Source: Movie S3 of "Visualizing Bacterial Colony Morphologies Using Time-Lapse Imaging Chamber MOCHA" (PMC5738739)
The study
The authors build a humidified chamber (MOCHA) with a computer-controlled standard camera, and use it to make long time-lapse movies of microbial growth at the scale of millimetres to centimetres, on agar or in liquid.

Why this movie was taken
It adapts the chamber to liquid culture, to study pellicles (biofilms at the air-liquid interface). The usual double-decker agar dish is replaced by a single well of a 12-well tissue culture plate, holding 4 ml of MSgg medium (minimal salts-glutamate-glycerol) inoculated with an overnight culture of Bacillus subtilis E42. These are ordinary colour photographs, with the camera facing down; no fluorescent marker is described. One well, one panel. The general method is one picture every 10 min, over days, with the chamber at about 22-25°C; the file repeats many frames, so the exact time per frame is unsure. No clock or scale bar is visible in the first and last frames.

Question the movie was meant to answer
How do the liquid and its surface change in appearance over days of culture, when, and where in the well?

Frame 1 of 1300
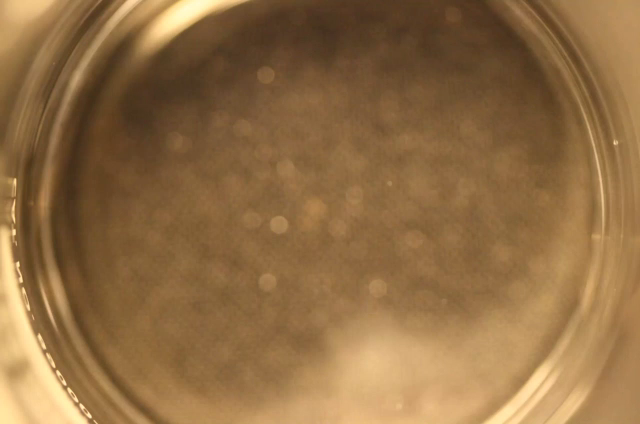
The well holds a still culture of Bacillus subtilis with one open face to the air, and the experiment asks when and where its cells turn that face into a pellicle. In MSgg the cells feed on glycerol and glutamate. In other work on B. subtilis, respiring cells deplete oxygen in the liquid below the surface, and flagellated swimmers gather near the air. As the phosphorylated regulator Spo0A rises, SinI blocks the repressor SinR, so part of the population makes exopolysaccharide and TasA fibres, which bind chains of cells into a sheet; BslA adds a water-repellent coat. Growth within the fixed wall can then compress and buckle the sheet into wrinkles. How closely E42 follows this programme is for the movie to show.

Now the population is probably still sparse and dispersed, adapting from the overnight culture to minimal medium. The liquid looks thin enough to see through to soft, defocused background, and no continuous skin, wrinkle or growth ring interrupts the surface or lines the wall. The scattered round blurs are out-of-focus specks, not colonies. Single cells are far below this resolution, so the frame rules out a mature pellicle but cannot exclude early division, swimming or a very thin surface layer.

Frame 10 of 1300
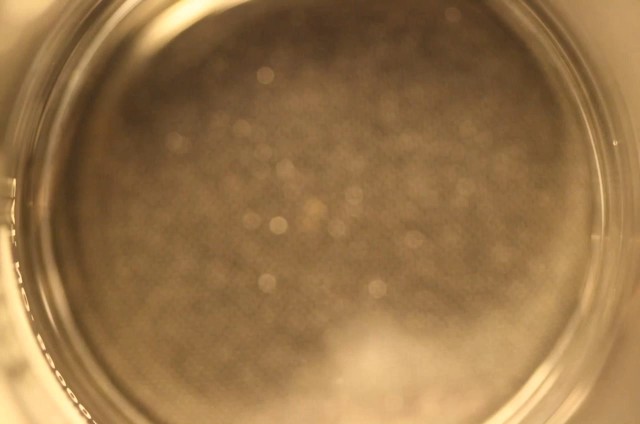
The culture shows no visible step toward a pellicle yet, as expected if the cells are still in lag or have had time for about one division at most. If each frame were a separate 10-min picture, this stretch would last about 90 min, and less with repeated frames. At 22-25°C in minimal medium, B. subtilis probably needs longer than that to retool its metabolism for glycerol and glutamate and multiply enough to cloud 4 ml.

The liquid stays as see-through as before, with only flicker-sized shifts in tone, and neither the open surface nor the wall contact line gains a film or ring. The soft round blurs keep their places, so they are probably fixed to the plate or lie beneath it; floating cell clumps would be expected to drift. Swimming, early division and the first matrix gene expression could all be under way unseen.

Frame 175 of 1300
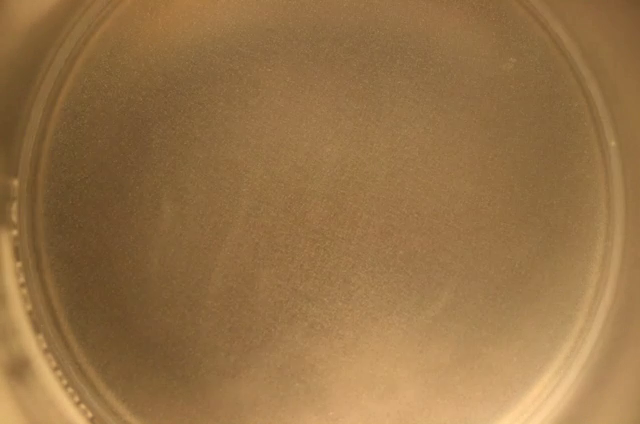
The culture has moved from swimming to settling at its surface. Turbidity rises first, probably from cell division: the fixed round blurs start to fade about 9 h in at the 10-min schedule, consistent with their lying beneath the culture. Pale bands about 0.4-0.6 mm wide appear at about 12 h, multiply and change position between pictures, so they are streams of dense cells, not wrinkles in a sheet. In other B. subtilis pellicle cultures, similar 0.4-mm streaks are mostly cells expressing flagellin and are missing from non-swimming and non-chemotactic mutants (PMC6499031). Oxygen-seeking bioconvection is therefore more likely here than thermal flow alone.

By now, at about 29 h, the streaks have almost gone and a fine grain covers the open surface nearly to the wall. Cells have probably formed clusters or chains at the interface, an early pellicle. Switching from flagella to matrix would fit the loss of streams, but the blurs have also vanished, so a cloudy surface could hide flow below. The bright meniscus glint has dulled; in that study the meniscus flattens at this stage, probably through surfactin, although turbidity alone could dim it. The grain arises across the well, and no wrinkles show yet.

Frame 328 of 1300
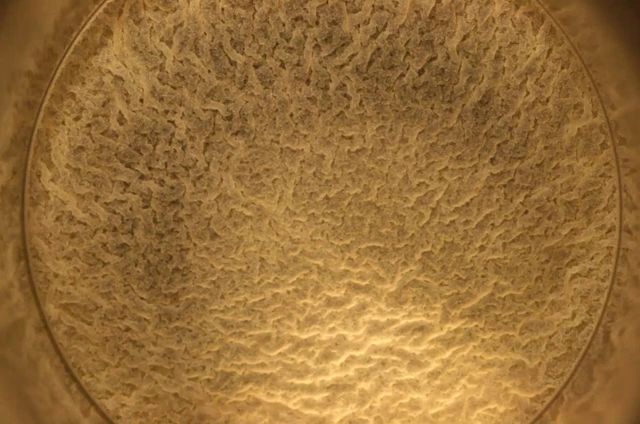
The surface cells have turned the grainy film into a continuous, buckled pellicle, and the whole sheet shifts sideways as it forms. Fine wrinkles, spaced about 0.35-0.4 mm, appear around the centre and on one side of it, then about 2 h later on the opposite side, with no front spreading from the wall. They lengthen and join into a network, then coarsen to about 0.4-0.55 mm with dark creases. Meanwhile the folds travel together toward the side that wrinkled first, by about 1.7 mm at the centre (taking the well as 22 mm wide) and hardly at all beside the wall. The shift is fastest at first and nearly stops by the end. A cohesive sheet held at its edge would move like this. Ahead of the shift, folds lie across it, as squeezing should make them; behind it, they run more nearly along it, as in a stretched sheet.

Cells in the film are probably dividing and secreting exopolysaccharide and TasA, so the confined sheet buckles; faster growth on one side could push it across, though flow below is possible. In floating elastic films, thicker or stiffer sheets form wider wrinkles, so coarsening suggests added biomass and matrix. The texture outside the rim mirrors the film just inside, so it is a reflection in the bare wall. Film has not visibly climbed the wall, as it does in some other pellicles (PMC6499031).

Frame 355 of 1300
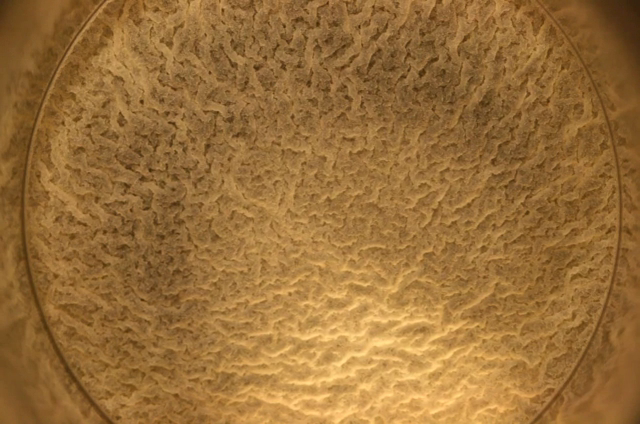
The pellicle holds its shape over this interval: the same folds, branch points and creases stay in place from the centre to the wall, with no new wrinkles, tears or sinking patches. The small tone shifts are no larger than flicker, so they do not show a change in the film.

The sheet's sideways expansion has therefore become very slow compared with the phase when wrinkles lengthened and joined, though this stretch covers at most about 4.5 h if each frame were a separate 10-min picture. Cells in the film are probably dividing more slowly as oxygen beneath the film or nutrients run short, while matrix already laid down keeps the folds in place. Thickening of the film, continued matrix secretion or the start of sporulation could go on without altering the pattern seen from above, so a stable surface does not mean inactive cells.

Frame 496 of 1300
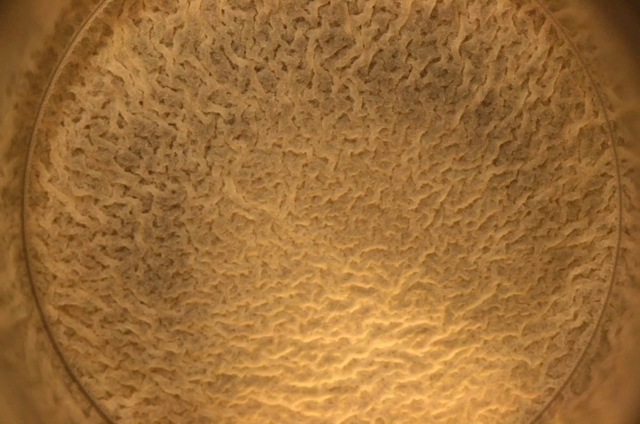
The pellicle keeps its wrinkle pattern but slowly matures in place: the main folds and branch points stay where they were, while the dark creases and thin, grainy patches between them gradually become paler and softer, most clearly in the darker region between the centre and the wall. No tear, sinking patch or new set of wrinkles appears.

Cells in the film are probably still adding biomass and matrix, so thin valleys thicken and scatter more light, without enough sideways growth to buckle the sheet again. This would fit the earlier suggestion that thickening could continue under a stable pattern. Drying, a small focus shift as the liquid level falls, or condensation could also soften the creases, so thickening is not proven. In other B. subtilis biofilms, some matrix producers later sporulate, often in raised folds; that may be starting here, but spores cannot be seen at this scale.

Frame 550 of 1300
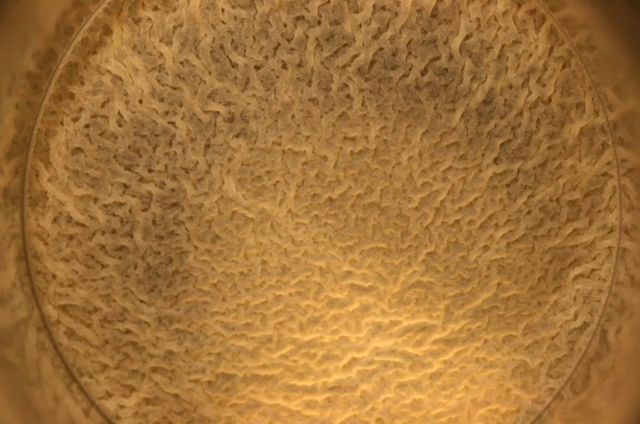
The pellicle has settled into a nearly static state. The same folds, branch points and creases persist from the centre to the wall, and no tear, detachment, sinking patch or second generation of wrinkles appears. Small shifts in brightness come and go with the flicker, and the slow paling of the creases noted earlier does not clearly continue, so this stretch adds no support for further thickening.

The matrix network probably now carries the sheet's shape, while cell division adds too little area to raise compression above what the existing folds can absorb. Falling glycerol, glutamate or oxygen could explain that slowdown, and slow growth in thickness could still escape a view from above. The interval lasts at most about 9 h if every frame were a separate 10-min picture. In other work, ageing pellicles accumulate spores and can later weaken or collapse; this film still looks intact and attached at the wall.

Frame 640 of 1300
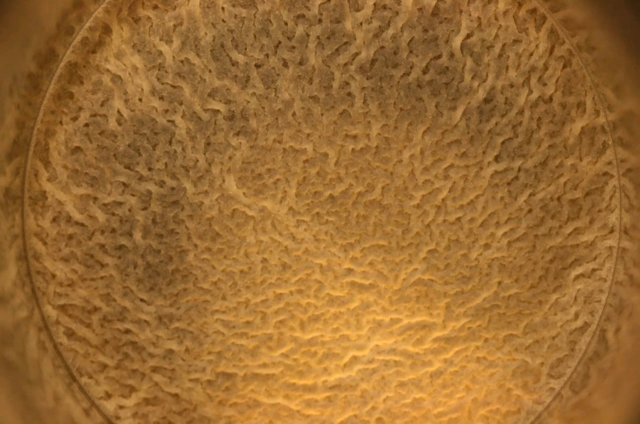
The pellicle keeps its shape but seems to gain pigment. The same ridges and branch points persist from the centre to the wall, and their contrast is unchanged or slightly stronger, so nothing here suggests that cells are still filling the valleys. The change is in tone: the film returns less short-wavelength light, and its long-to-short wavelength ratio rises by about 10-14% around the centre and in the most brightly lit part, against about 3% beside the well. In other work, B. subtilis on MSgg makes brown pulcherrimin, which locks up ferric iron and stops biofilm expansion (PMC6613138), and MSgg pellicles turn yellow-brown with age (PMC9005697). A similar pigment is probably building up here, but the movie cannot identify it, and a drift in lighting could contribute.

At the 10-min schedule this stretch lasts about 15 h. The centre of the sheet moves by only about 0.1 mm, back against its earlier shift, so any growth is too small or too even to alter the folds. The matrix has probably set them in place. Iron shortage could help explain the lack of expansion. Large-scale matrix breakdown should loosen folds or open gaps, and neither appears; sporulation or limited lysis would look the same from above.

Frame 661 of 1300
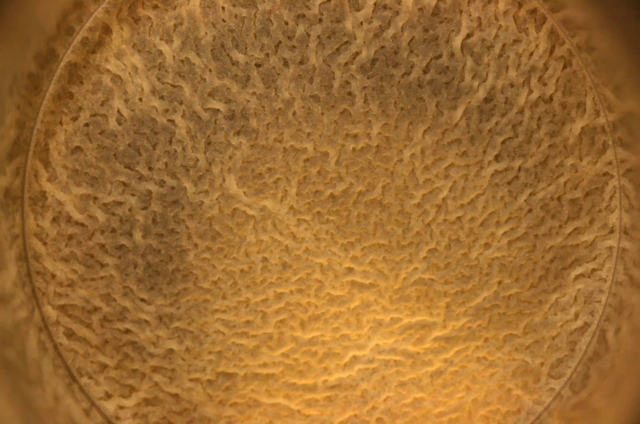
The pellicle did not visibly change: its cells and matrix hold the same ridges, branch points and creases from the centre to the wall, and no fold opens, tears or sinks. The ridges look flatter and lower in contrast for one brief moment late in the interval, then return in the same places within about an hour at the 10-min schedule. A growing or weakening film would be unlikely to undo its change so exactly and so fast, so this is probably a shift in lighting or condensation.

The stretch covers about 3.5 h, so slow processes could easily go unnoticed. The stable pattern tells us that any remaining division adds too little area to reshape the folds, and that any matrix loss has not yet weakened the sheet enough to relax them.

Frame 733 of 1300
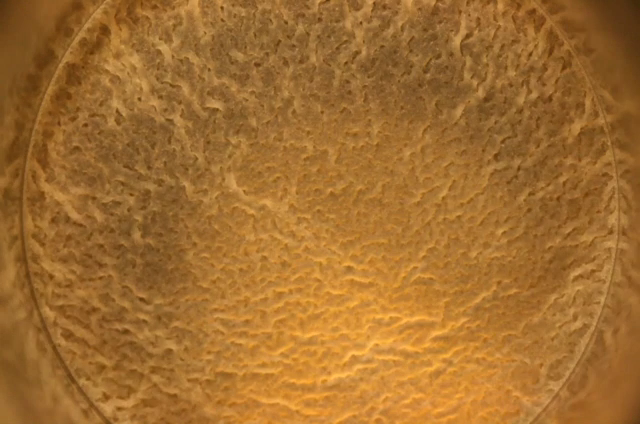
The pellicle is still whole, but its folds are losing height. Over roughly the last 7 h of this stretch, ridges become fainter and narrower and many creases shrink into small, separate pits, while the main branch points stay in place. Relief contrast falls by about a fifth around the centre and in much of the outer film, and by only about a tenth on the side toward which the young sheet had moved. The decline runs through many successive pictures, unlike the brief flattening seen earlier, so a passing change in lighting or condensation is unlikely, though a lasting one remains possible.

Two processes could explain it. Cells and matrix may be filling the valleys, which would revive the earlier thickening idea. Alternatively, the sheet may be relaxing as growth stops, or as some cells lyse and the matrix weakens. In another strain's MSgg pellicles, stiffness falls after its peak as dead cells increase and many live cells sporulate (PMC9005697). The tone of the film also keeps deepening, by about 13-17% around the centre and in the brightest part and hardly at all beside the well, so brown pigment is probably still accumulating as expansion ends. No tear, sinking patch or gap at the wall appears, so any weakening has not yet broken the matrix network.

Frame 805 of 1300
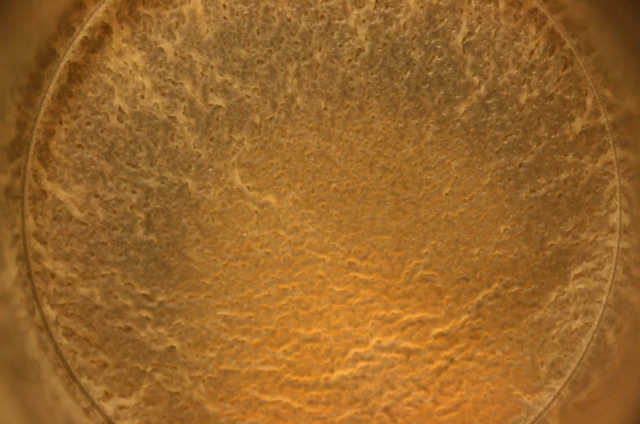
The pellicle goes on losing relief, and the loss now lasts, so a passing change in lighting or condensation is a weaker explanation for the flattening seen earlier. Short, fine wrinkles fade first and most completely around the centre, leaving a nearly smooth, finely grained sheet, while the largest folds and those near the wall thin but persist. The decline slows toward the end, with no sudden collapse, tear or gap at the wall.

The centre of the sheet also creeps back by about 0.1 mm, continuing a slow reversal of its early shift that began during the stable phase. Both changes fit a sheet whose compression is easing: shallow wrinkles vanish while deep folds, probably fixed by more matrix, persist. Ageing cells may be making less matrix, lysing or sporulating, but filled valleys could look similar. The film also deepens in tone by about another 10-14%, so pigment is probably still building up.

Tiny glints appear early in this stretch and roughly double by its end, mainly in the darker outer film. They suggest a wetter surface, either from condensed droplets or from liquid seeping through as the BslA coat weakens. Wetting could also soften the relief, and these frames cannot separate the causes.

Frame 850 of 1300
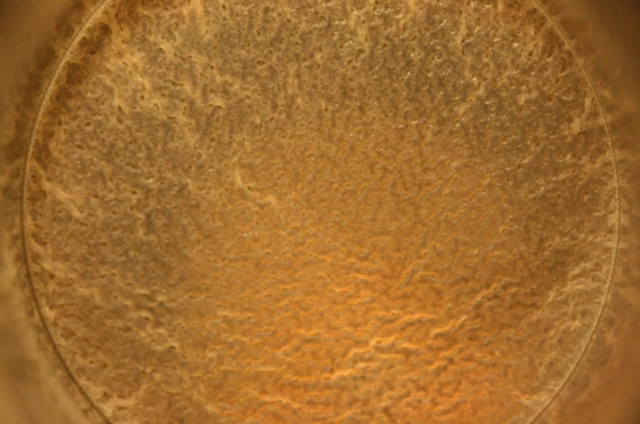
The pellicle's overall flattening comes to a halt while its surface becomes patchier and probably wetter. Between the centre and the wall, mid-sized ridges still thin and break into shorter pieces, whereas the largest folds persist. Total relief contrast nevertheless stops falling, because finer texture now replaces what the old folds lose. The change is gradual, over about 7.5 h at the 10-min schedule, and no tear or gap at the wall opens.

Around the centre, the sheet that had become nearly smooth now gains a coarser mottle of small, soft, dark patches. Even filling of valleys by new cells and matrix would not readily produce this, so that idea weakens a little. Local thinning, through cell lysis or matrix loss, or small wet patches letting more light through, would fit better, but neither can be identified from above. The glints nearly double in the darker outer film and remain almost absent around the centre, supporting a lasting wet surface. Condensed droplets and liquid passing a failing BslA coat both remain possible; sporulation may accompany this ageing unseen.

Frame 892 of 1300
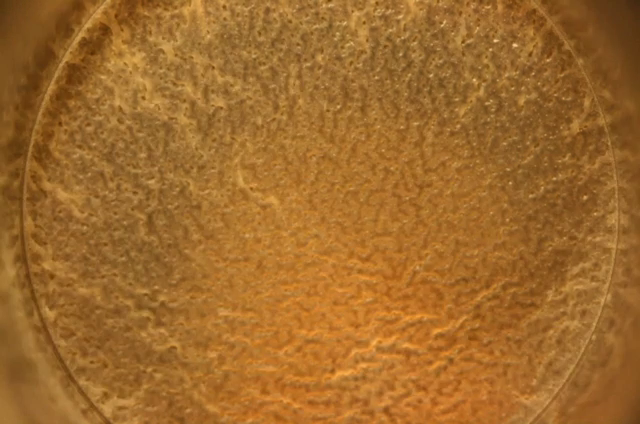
The pellicle's fine structure is reorganising while its large folds go on shrinking. Around the centre, the soft dark patches noted earlier gradually sharpen and many join into short, branching lines between smoother, paler islands, raising relief contrast there by about a sixth. A new relief is therefore growing, not just an old one fading. The ridges nearby thin and break up, and the centre of the sheet creeps by about 0.1 mm relative to the wall while its edge stays put. No tear opens.

The gradual joining makes scattered wet spots a less complete explanation. Local lysis or matrix loss could be thinning the film along connected paths. The lines could equally be shallow grooves left as the islands flatten or swell with water, and a view from above cannot separate depth from thickness. Glints nearly double again in the darker outer film and a few now appear around the centre, fitting wetting by condensed droplets or seeping liquid. Enough matrix evidently remains to hold the ageing sheet together; sporulation may be under way unseen.

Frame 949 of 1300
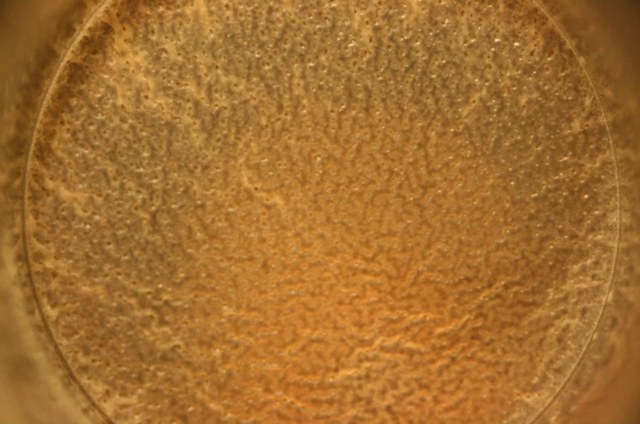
The pellicle keeps trading its large folds for a fine, maze-like relief. Ridges between the centre and the wall thin and break up further, while the branching lines around the centre strengthen and now extend among the fading ridges. Little of the earlier fold pattern is left. The centre creeps by a further 0.15 mm or so, and no tear or hole opens. At one place on the wall, a bright sliver under half a millimetre long has appeared along the film's edge, perhaps where the film is starting to pull away, perhaps a bead of liquid.

The lines average about 0.45 mm apart in nearly every part of the well, although individual spacings vary widely. A similar scale everywhere is not what patchy lysis alone would readily give, so the lines may be shallow buckling. If ageing cells and matrix take up water, or the upper layer still expands, a softened sheet could crumple finely even as its old folds relax. In that case the earlier idea of simply easing compression is incomplete. Thinning along the lines remains possible, since depth cannot be measured from above.

Glints increase further, including around the centre, so wetting is no longer mainly in the darker outer film. Loss of BslA repellency or condensation could cause this, and curved, wet islands would also reflect more light.

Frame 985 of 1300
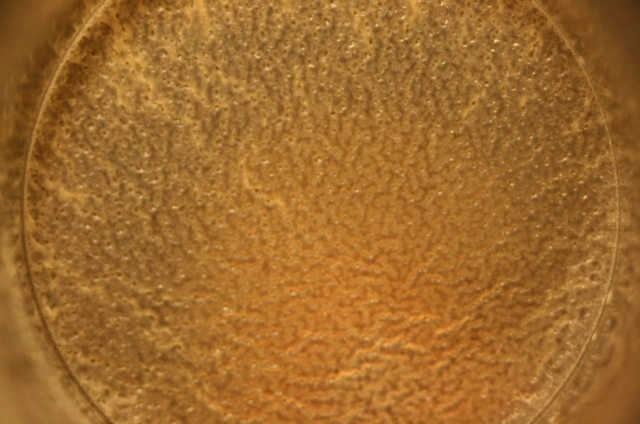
The pellicle continues the same slow remodelling, with no new phase. Around the centre, the fine lines become more distinct and continuous, raising contrast there by about 8%, so the maze looks cleaner between smooth islands, while the remaining ridges between centre and wall thin slightly. The film near most of the wall barely changes, but the bright sliver at its edge becomes stronger. The stretch lasts about 6 h at the 10-min schedule.

Lines that sharpen in place without widening into gaps fit shallow grooves between swelling or flattening islands somewhat better than advancing lysis, although slow thinning along them remains possible. Probably the matrix still joins the islands into one sheet while starved cells add little area.

Glints still increase, by nearly a fifth overall, chiefly around the centre and in part of the outer film, while on one outer side they have levelled off. Many stay in place. That fits reflections from wet, curved relief on the film, although small, stable droplets would look similar. Sporulation and limited lysis remain unseen.

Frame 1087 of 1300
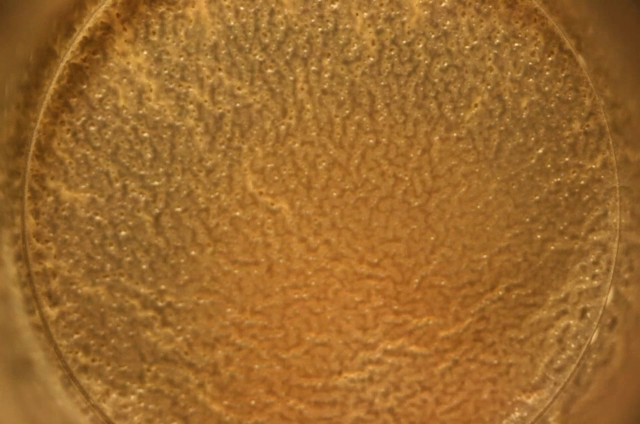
The pellicle continues to lose its old folds while its fine maze slowly coarsens. Between the centre and the wall, ridges thin and break into short pieces. Around the centre, the smooth islands look broader, with mean spacing up by about 5% and contrast unchanged, and the maze now reads more clearly into the outer film. The change is gradual over about 17 h at the 10-min schedule, and no tear opens within the sheet. The bright sliver at the wall lengthens to about 0.7 mm, so the edge may be slowly coming away there.

Broader islands fit neighbouring ones merging as shallow grooves flatten, probably in a soft, swollen matrix. Lysis advancing along the grooves should instead widen or open them, so it looks less likely as the main cause. The whole sheet creeps by nearly 0.2 mm at the centre and almost none at the wall, carrying the thin strand near the centre with it. The film therefore still stretches and shortens as one cohesive sheet held at its edge.

Glints around the lower centre first rise and then fall back, while most in the outer film persist. Wet, curved relief that is flattening could do this. Sporulation remains unseen.

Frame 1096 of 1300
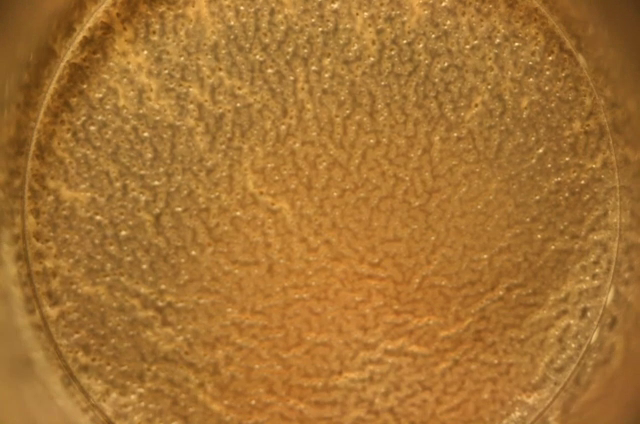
The pellicle did not visibly change: its cells and matrix hold the same maze of grooves and islands around the centre, the same fading ridges toward the wall, and the same pits and strands. The film only brightens and dims slightly, back and forth, as the lighting flickers. About 1.5 h passed at the 10-min schedule, so the slow coarsening of the maze would not be expected to show here.

This stillness tells us that the remodelling has no fast phase at this point: no groove suddenly opens, the bright sliver at the wall does not visibly grow, and the sheet moves by only about 0.02 mm, so its creep is slow. Individual glints also keep their positions, again consistent with wet, curved relief on the film, though pinned droplets could do the same. Slow swelling, lysis or sporulation could continue unseen.

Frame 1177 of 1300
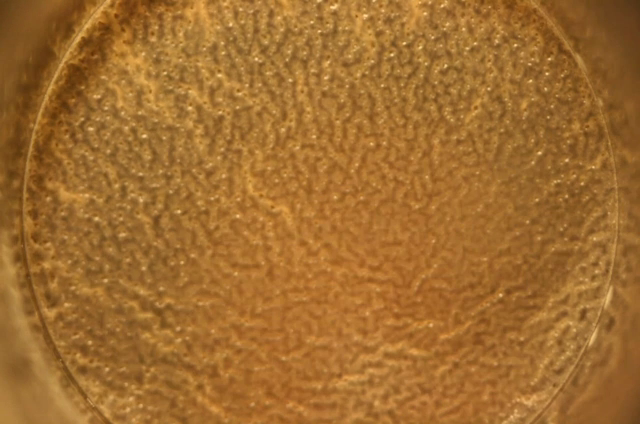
The pellicle's old ridges go on shrinking, but its fine maze becomes slightly stronger. Around the centre, contrast between grooves and islands rises by about 7% while their spacing stays the same, and the islands read as short, worm-like pale strips. The ridges between centre and wall shrink further but keep their courses. The change is gradual over about 13.5 h at the 10-min schedule, and the sheet itself stays whole. Its edge may not: the bright sliver at one place on the wall reaches about 1 mm, most simply a narrow strip where the film is coming away, though liquid held there could look similar.

Grooves that gain contrast without spreading or opening fit shallow buckles in a swollen or still slightly compressed matrix. Slow thinning along them, through lysis or matrix loss, could also darken them, and a view from above cannot decide. Glints dwindle further around the lower centre but persist in the outer film; local flattening or drying, or shrinking droplets, could explain that. The strand near the centre keeps its shape, so enough matrix probably remains to keep the sheet cohesive. Sporulation remains unseen.

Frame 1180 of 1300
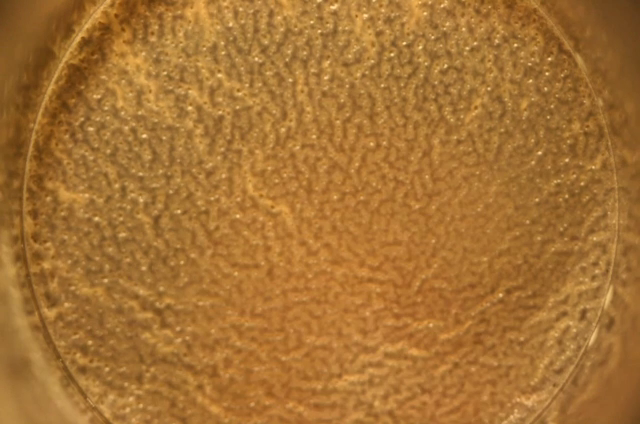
The pellicle did not visibly change: its cells and matrix hold the same maze, the same faint ridges toward the wall, and the same glints and strand near the centre. About 30 min passed at the 10-min schedule, too short for the slow remodelling seen so far to show. The scene brightens a little, most likely from the lighting, and any extra crispness of the grooves is too small to count as a change in living film.

The stillness again shows that nothing in the film breaks or slips suddenly, so its matrix is still cohesive. Slow swelling, lysis or sporulation could continue unseen.

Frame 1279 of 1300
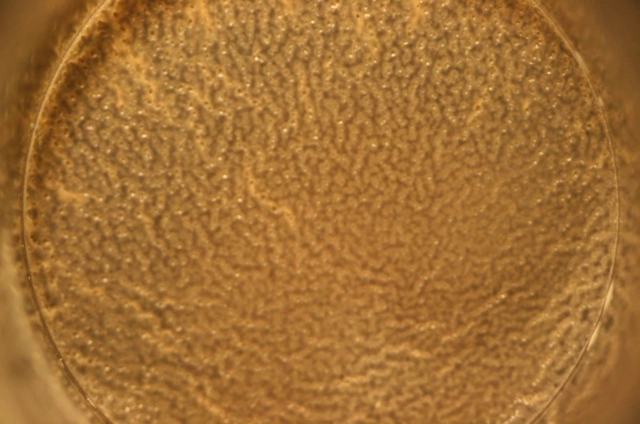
The pellicle is still remodelling slowly: its cells and matrix strengthen the fine maze while the last old ridges sink into it. Around the centre, groove contrast rises by about 8% with no change in spacing. On the side of the centre where folds had lasted longest, ridges become a little fainter and more broken without changing course, and short, worm-like islands now show more evenly between them. The grooves hold their paths and do not widen into gaps, and the sheet's centre moves by less than 0.1 mm. Glints decline by about an eighth, mostly on one outer side. The bright sliver at the wall lengthens further, past 1 mm. The stretch lasts about 16.5 h at the 10-min schedule.

A maze that strengthens while the folds fade suggests that the two reliefs have different causes: early growth compression probably raised the folds, whereas later swelling or crumpling of a softened matrix made the maze. Slow lysis could contribute, but any loss has not broken the sheet, although its edge may be coming away in one place. Starved cells may largely have sporulated by now, which this view cannot show.

